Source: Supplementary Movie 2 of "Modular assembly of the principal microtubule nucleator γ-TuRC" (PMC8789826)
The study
The authors examine how the human γ-TuRC is put together and what the actin molecule inside it does. Part of the work uses human RPE1-hTERT cells in which the start of the γ-TuRC subunit GCP6 was removed with CRISPR/Cas9 (ΔN-GCP6, first 60 amino acids deleted), a deletion designed to take away the helices that contact actin.

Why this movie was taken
It is one of three live-cell movies used to time mitosis: wild type, ΔN-GCP6 clone #1 (this one) and ΔN-GCP6 clone #2. The cells stably express γ-tubulin-mRuby2, a centrosome marker, shown in green, and mNeonGreen-LaminB1, a nuclear envelope marker, shown in red; these are pseudo-colours, swapped relative to the tags' own colours. Single panel, DeltaVision fluorescence microscope, one frame every 4 min. The printed clock (h:min) runs from -00:08 to 02:16; its zero is a reference event chosen by the authors. No scale bar is seen in the two frames checked.

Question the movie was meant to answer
How do the centrosomes and the nuclear envelope of a ΔN-GCP6 cell change through mitosis, and when?

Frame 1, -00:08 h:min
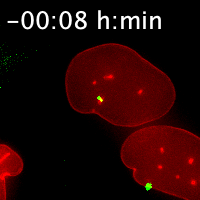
These RPE1 cells are still in interphase or at the very start of mitosis, with closed nuclei and centrosomes that have not moved apart. LaminB1 forms a continuous rim around each nucleus, so the lamina, the filament mesh lining the inner nuclear membrane, is intact. Its bright internal spots are probably folds of the envelope reaching into the nucleus.

In the central cell, γ-tubulin marks two touching foci, probably a duplicated centrosome pair not yet separated. They overlie the nucleus and so presumably sit on its upper or lower surface, or in an indentation, since centrosomes are cytoplasmic. Its neighbour carries one compact γ-tubulin cluster at the nuclear edge.

Centrosomes concentrate γ-TuRCs, which template new microtubules. In normal mitosis, they recruit more γ-TuRC as they mature, kinesin-5 and dynein help drive them apart, and mitotic kinases disassemble the lamina so that spindle microtubules can reach the chromosomes. The lamina later reforms around two daughter nuclei.

Here GCP6 lacks the N-terminal region expected to contact the actin inside γ-TuRC. The movie asks whether centrosome separation and lamina breakdown and reassembly still run on schedule; judging any delay requires the wild-type movie. Because only centrosomes and lamina are labelled, microtubules and chromosomes must be inferred.

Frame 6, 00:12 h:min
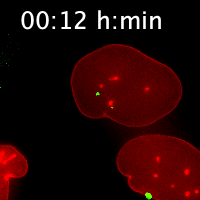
The central cell has split its centrosome pair, the first step toward a two-poled spindle. Its γ-tubulin foci still touch at -00:04, stand apart at 00:00 and keep separating to about a sixth of the nucleus's length by 00:12, with the gap growing more slowly toward the end. Clock zero therefore probably marks the start of separation.

The linker between the centrosomes has presumably dissolved, and kinesin-5 sliding antiparallel microtubules, with dynein pulling along the nuclear surface, could supply the force. The nucleus also turns slightly, perhaps from the same pulling.

The LaminB1 rim remains continuous, so separation has begun before lamina breakdown, as in the prophase pathway of other cells. Neither focus clearly gains γ-tubulin, so maturation is not yet evident. One looks smaller, either because it holds less γ-TuRC or because it lies out of focus. The neighbour keeps one cluster and is a useful non-separating comparison. ΔN-GCP6 thus does not prevent separation from starting here.

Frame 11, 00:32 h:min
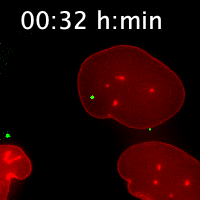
The cell is now driving its two centrosomes toward opposite sides of the nucleus, setting up spindle poles while the lamina is still closed. The gap between the γ-tubulin foci grows from about a sixth to more than half of the nucleus's length, fastest after 00:24, so the slowing noted at 00:12 was only temporary.

The smaller centrosome does most of the travelling. Measured against the LaminB1 spots, it moves roughly four times as far as its partner, and by 00:32 it sits just outside the lamin rim, confirming its cytoplasmic position. The larger one stays nearly still until 00:24, then moves the other way. Such two-way movement fits kinesin-5 pushing the pair apart, while envelope-bound dynein probably helps keep the centrosomes close to the nucleus; unequal anchoring or microtubule number could explain the asymmetry.

The LaminB1 rim stays continuous, and neither focus clearly enlarges, so lamina breakdown and obvious γ-TuRC recruitment have not begun. The neighbour's cluster leaves view, ending that comparison.

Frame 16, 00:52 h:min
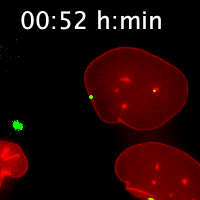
The dividing cell is no longer pushing its centrosomes steadily apart but repositioning them around a still-closed nucleus. The gap between its γ-tubulin foci peaks at about 00:40, at roughly two-thirds to three-quarters of the nucleus's length, then shortens as the smaller centrosome moves from the rim across the nuclear face, fastest after 00:44. The larger one ends up at the opposite rim, partly because the nucleus drifts past it.

The shorter gap need not mean the pair is collapsing: a centrosome sliding over the curved nucleus also looks closer in this view. Dynein on the envelope, with kinesin-5 still pushing, probably drives this. By 00:52 the smaller focus overlaps a pre-existing LaminB1 spot, by chance or because it sits in a fold.

The LaminB1 rim remains unbroken 52 minutes after separation began, and neither focus clearly gains γ-tubulin. Whether this is a delay needs wild type. In a non-dividing neighbour, the γ-tubulin cluster enlarges within one frame and then holds, more likely a focus shift than recruitment.

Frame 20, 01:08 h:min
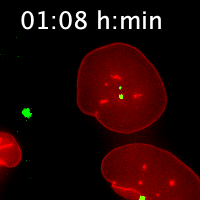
The ΔN-GCP6 cell is repositioning both centrosomes over the middle of a nucleus that is still closed. The projected gap between its γ-tubulin foci falls from about three-fifths of the nucleus's length to a tenth, fastest between 01:00 and 01:04. The larger focus leaves the rim and now travels farther than the smaller one. The smaller focus moves off the LaminB1 spot, so it was not held there in a fold.

The pair may truly be coming together, if inward force now outweighs kinesin-5; in U2OS cells arrested before mitosis, separated centrosomes return to the middle of the nucleus when kinesin-5 is blocked (PMC7262599). More likely, I think, the centrosomes are settling above and below the nucleus and line up along the viewing axis. In other RPE1 cells, dynein on the envelope helps place them on the shortest nuclear axis before the envelope opens (PMC10791920). This view cannot tell these apart; later pole positions may.

The nucleus also turns by roughly 20° and becomes rounder in outline, possibly because the cell is beginning to round up. The LaminB1 rim remains unbroken. Both γ-tubulin foci look larger in the last two frames, while a non-dividing neighbour's cluster does not grow. This could be the start of γ-TuRC recruitment, or the foci coming into better focus as they move.

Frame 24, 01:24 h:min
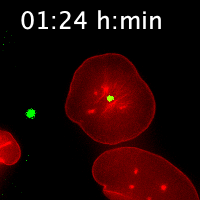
The dividing cell's centrosomes now seem to be mechanically engaging the nuclear envelope, a step that in other cells helps tear the lamina at the end of prophase. Fine LaminB1 wrinkles, first clear at 01:20 and stronger by 01:24, radiate from where the γ-tubulin foci lie. The neighbouring nucleus shows none. Dynein anchored on the envelope probably walks toward the centrosomes along microtubules, dragging membrane and lamina into folds. The LaminB1 spots near the centrosomes draw nearly a tenth closer together, fitting that pull. Alternatively, growing microtubules could be pushing grooves into a lamina already softened by mitotic kinases.

The foci stay apart until 01:12, then converge and are a single mass by 01:20. Alignment above and below the nucleus and true reunion both remain possible. By 01:24 the mass covers about a third more area than the two foci together did at 01:12, while a non-dividing neighbour's cluster does not grow. Overlap alone should not add that much, so the centrosomes are probably maturing by recruiting γ-TuRC, a step that depends on the kinase Plk1 in other cells (PMC2695007). A focus change could contribute.

The LaminB1 rim becomes wavier and its notch shallower, yet it shows no gap, so breakdown has probably not begun 84 minutes after separation started.

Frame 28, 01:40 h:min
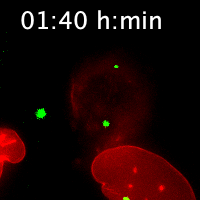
The cell has dismantled its nuclear lamina and is setting its centrosomes apart as spindle poles, so it has passed from prophase into prometaphase. At 01:28 the LaminB1 rim buckles deeply and a lamin-poor patch opens around the centrosomes. By 01:32 the rim is in pieces, with lamin heaped around the larger centrosome, and by 01:40 only a faint arc and haze remain. Neighbouring laminas stay bright, ruling out bleaching. CDK1 and other kinases presumably disassemble the filaments while dynein tears and gathers the sheet; the haze is probably released LaminB1, partly still on membranes. It is weakest between the poles, where chromosomes and spindle probably lie.

The γ-tubulin foci part steadily, from about a tenth to nearly three-fifths of the former nuclear length. Either kinesin-5 now drives them apart, or a spindle standing on end is tipping into view; both may contribute. Now that they are apart again, both foci are about twice as large in area as at 01:12, while a non-dividing neighbour's cluster is unchanged. Both centrosomes have therefore probably matured by taking on γ-TuRC. The smaller one is still only about a third the area of the larger, suggesting unequal γ-TuRC content or focal depth. ΔN-GCP6 thus permits breakdown, about 90 minutes after separation began, and apparently γ-TuRC recruitment too.

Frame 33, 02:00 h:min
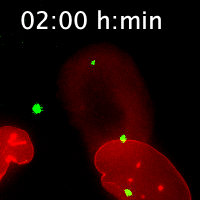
The ΔN-GCP6 cell has probably held a two-poled spindle through late prometaphase and metaphase and just entered anaphase. From 01:40 to 01:56 the gap between its γ-tubulin foci changes little, dipping slightly and then recovering, as expected when pushing and pulling forces balance while chromosomes attach and align. Between 01:56 and 02:00 the gap grows by about 30% and the pole axis swings by roughly 25°. Cohesin cleavage would release sister chromatids as microtubules between the half-spindles slide apart, and cortical dynein may pull the poles.

A spindle tilting into view could also lengthen the gap. However, the LaminB1-poor zone, where spindle and chromosomes probably exclude lamin, stretches along the axis at the same moment, favouring anaphase. Unlabelled chromosomes leave this unproven.

The last lamina arc is nearly gone by 01:48, leaving diffuse LaminB1 with no new rims, so reassembly has not visibly begun. The smaller pole stays smaller, yet the spindle remains bipolar. If this is anaphase, it came about half an hour after breakdown.

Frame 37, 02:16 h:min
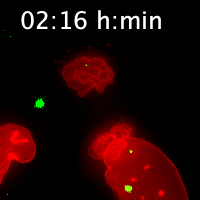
The ΔN-GCP6 cell has divided and is rebuilding a nuclear envelope in each daughter, confirming that the pole separation at 02:00 was anaphase. By 02:04 the LaminB1 haze outlines two lobes joined by a waist, where an actomyosin ring is presumably constricting. The poles move about 15% farther apart by then and afterwards barely separate.

At 02:08 faint LaminB1 outlines appear in both daughters, and by 02:16 they are bright and folded as the cytoplasmic haze fades. CDK1 loss and phosphatases probably let released lamin reassemble around chromosomes, with nuclear import supplying more. The fully visible nucleus widens by about a fifth; its lobes may smooth out as import continues, though chromosomes are unlabelled.

Both γ-tubulin foci shrink while non-dividing neighbours' clusters hold, fitting γ-TuRC shedding at mitotic exit, though focus may contribute.

Reassembly comes about 40 minutes after breakdown began. ΔN-GCP6 permits bipolar division here; only wild type can reveal delay.

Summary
Centrosomes concentrate γ-TuRC, which starts the microtubules that move the poles and build the spindle. The lamina keeps the nucleus closed until mitotic kinases, probably helped by dynein pulling, take it apart. In this ΔN-GCP6 cell, the γ-tubulin foci touch until -00:04 and part from 00:00, reaching their widest prophase gap near 00:40 inside an unbroken LaminB1 rim. They then move over the middle of the nucleus and appear merged by 01:20, either truly together or stacked above and below it. Lamina wrinkles radiate from them at 01:20-01:24; the lamina opens around the centrosomes at 01:28 and its rim is in pieces by 01:32. The poles part again to a gap that stays nearly steady from 01:40 to 01:56, consistent with a bipolar spindle. Both foci grow from about 01:04, and together reach roughly four times their 00:00 signal by 01:56, while a neighbour's cluster holds steady after 00:36, so γ-TuRC was probably recruited. Pole separation at 02:00 marks anaphase, supported by two lobes at 02:04. LaminB1 outlines return at 02:08 and are bright and folded at 02:16, while the γ-tubulin foci shrink. Microtubules, motors and chromosomes were inferred, not seen.

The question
The movie answers the question clearly for the order and timing of visible events in this cell, to within about 4 minutes. Centrosomes separate at 00:00 (compare -00:08 and 00:32), the lamina opens at 01:28 (intact at 01:08, dispersed by 01:40), anaphase is first evident at 02:00, and lamina re-forms from 02:08 (bright at 02:16). Separation to first opening thus takes about 88 minutes, and opening to reassembly about 40. The authors' legend places breakdown at 01:56 and re-formation at 02:12. Its breakdown mark comes about 28 minutes after the first visible opening, so it probably uses a later criterion, perhaps full dispersal. By the visible criteria, the wild-type cell's lamina opens about 64 minutes after separation and re-forms about 40 minutes later; the clone #2 cell takes roughly 120 and 50. In these three cells, both mutants therefore spend longer before breakdown, and the legend times (92, 116 and 144 minutes) agree. One cell each cannot establish a delay; that needs many cells. The movie answers only partly where the centrosomes go before breakdown, because depth is lost, and metaphase cannot be timed without chromosomes.

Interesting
1. One centrosome keeps a smaller γ-tubulin focus from 00:00 into mitosis, although both grow about threefold to fourfold in area. The poles are also unequal in the wild-type and clone #2 movies, so this need not come from ΔN-GCP6. Confident in the gain in displayed signal; low confidence that γ-TuRC content is unequal, because focus, display saturation and reporter level could contribute. Test with calibrated z-stacks, endogenous γ-tubulin and pericentrin staining, and microtubule regrowth, against wild type.

2. The centrosomes separate widely, then converge before the lamina opens (00:40-01:20). The wild-type and clone #2 cells do this too, so it is not specific to the mutant. They may be aligning with the short nuclear axis, as reported for RPE1 cells (PMC10791920), or losing separation as inward forces outweigh kinesin-5 (PMC7262599). Confident in the projected motion, unsure of the cause. Test with 3D tracking, tubulin labelling, and dynein or kinesin-5 inhibition.

3. The daughter nuclei are lobed and folded at 02:16, and one lies partly over a neighbour's nucleus. This may be ordinary early reassembly, or chromosomes packed unevenly after segregation errors; the wild-type movie ends only about 4 minutes after its lamina returns, too soon to compare. Confident in the shape, low for errors. Test with a DNA label, longer imaging, and scoring lagging chromosomes and micronuclei in wild type and both clones.

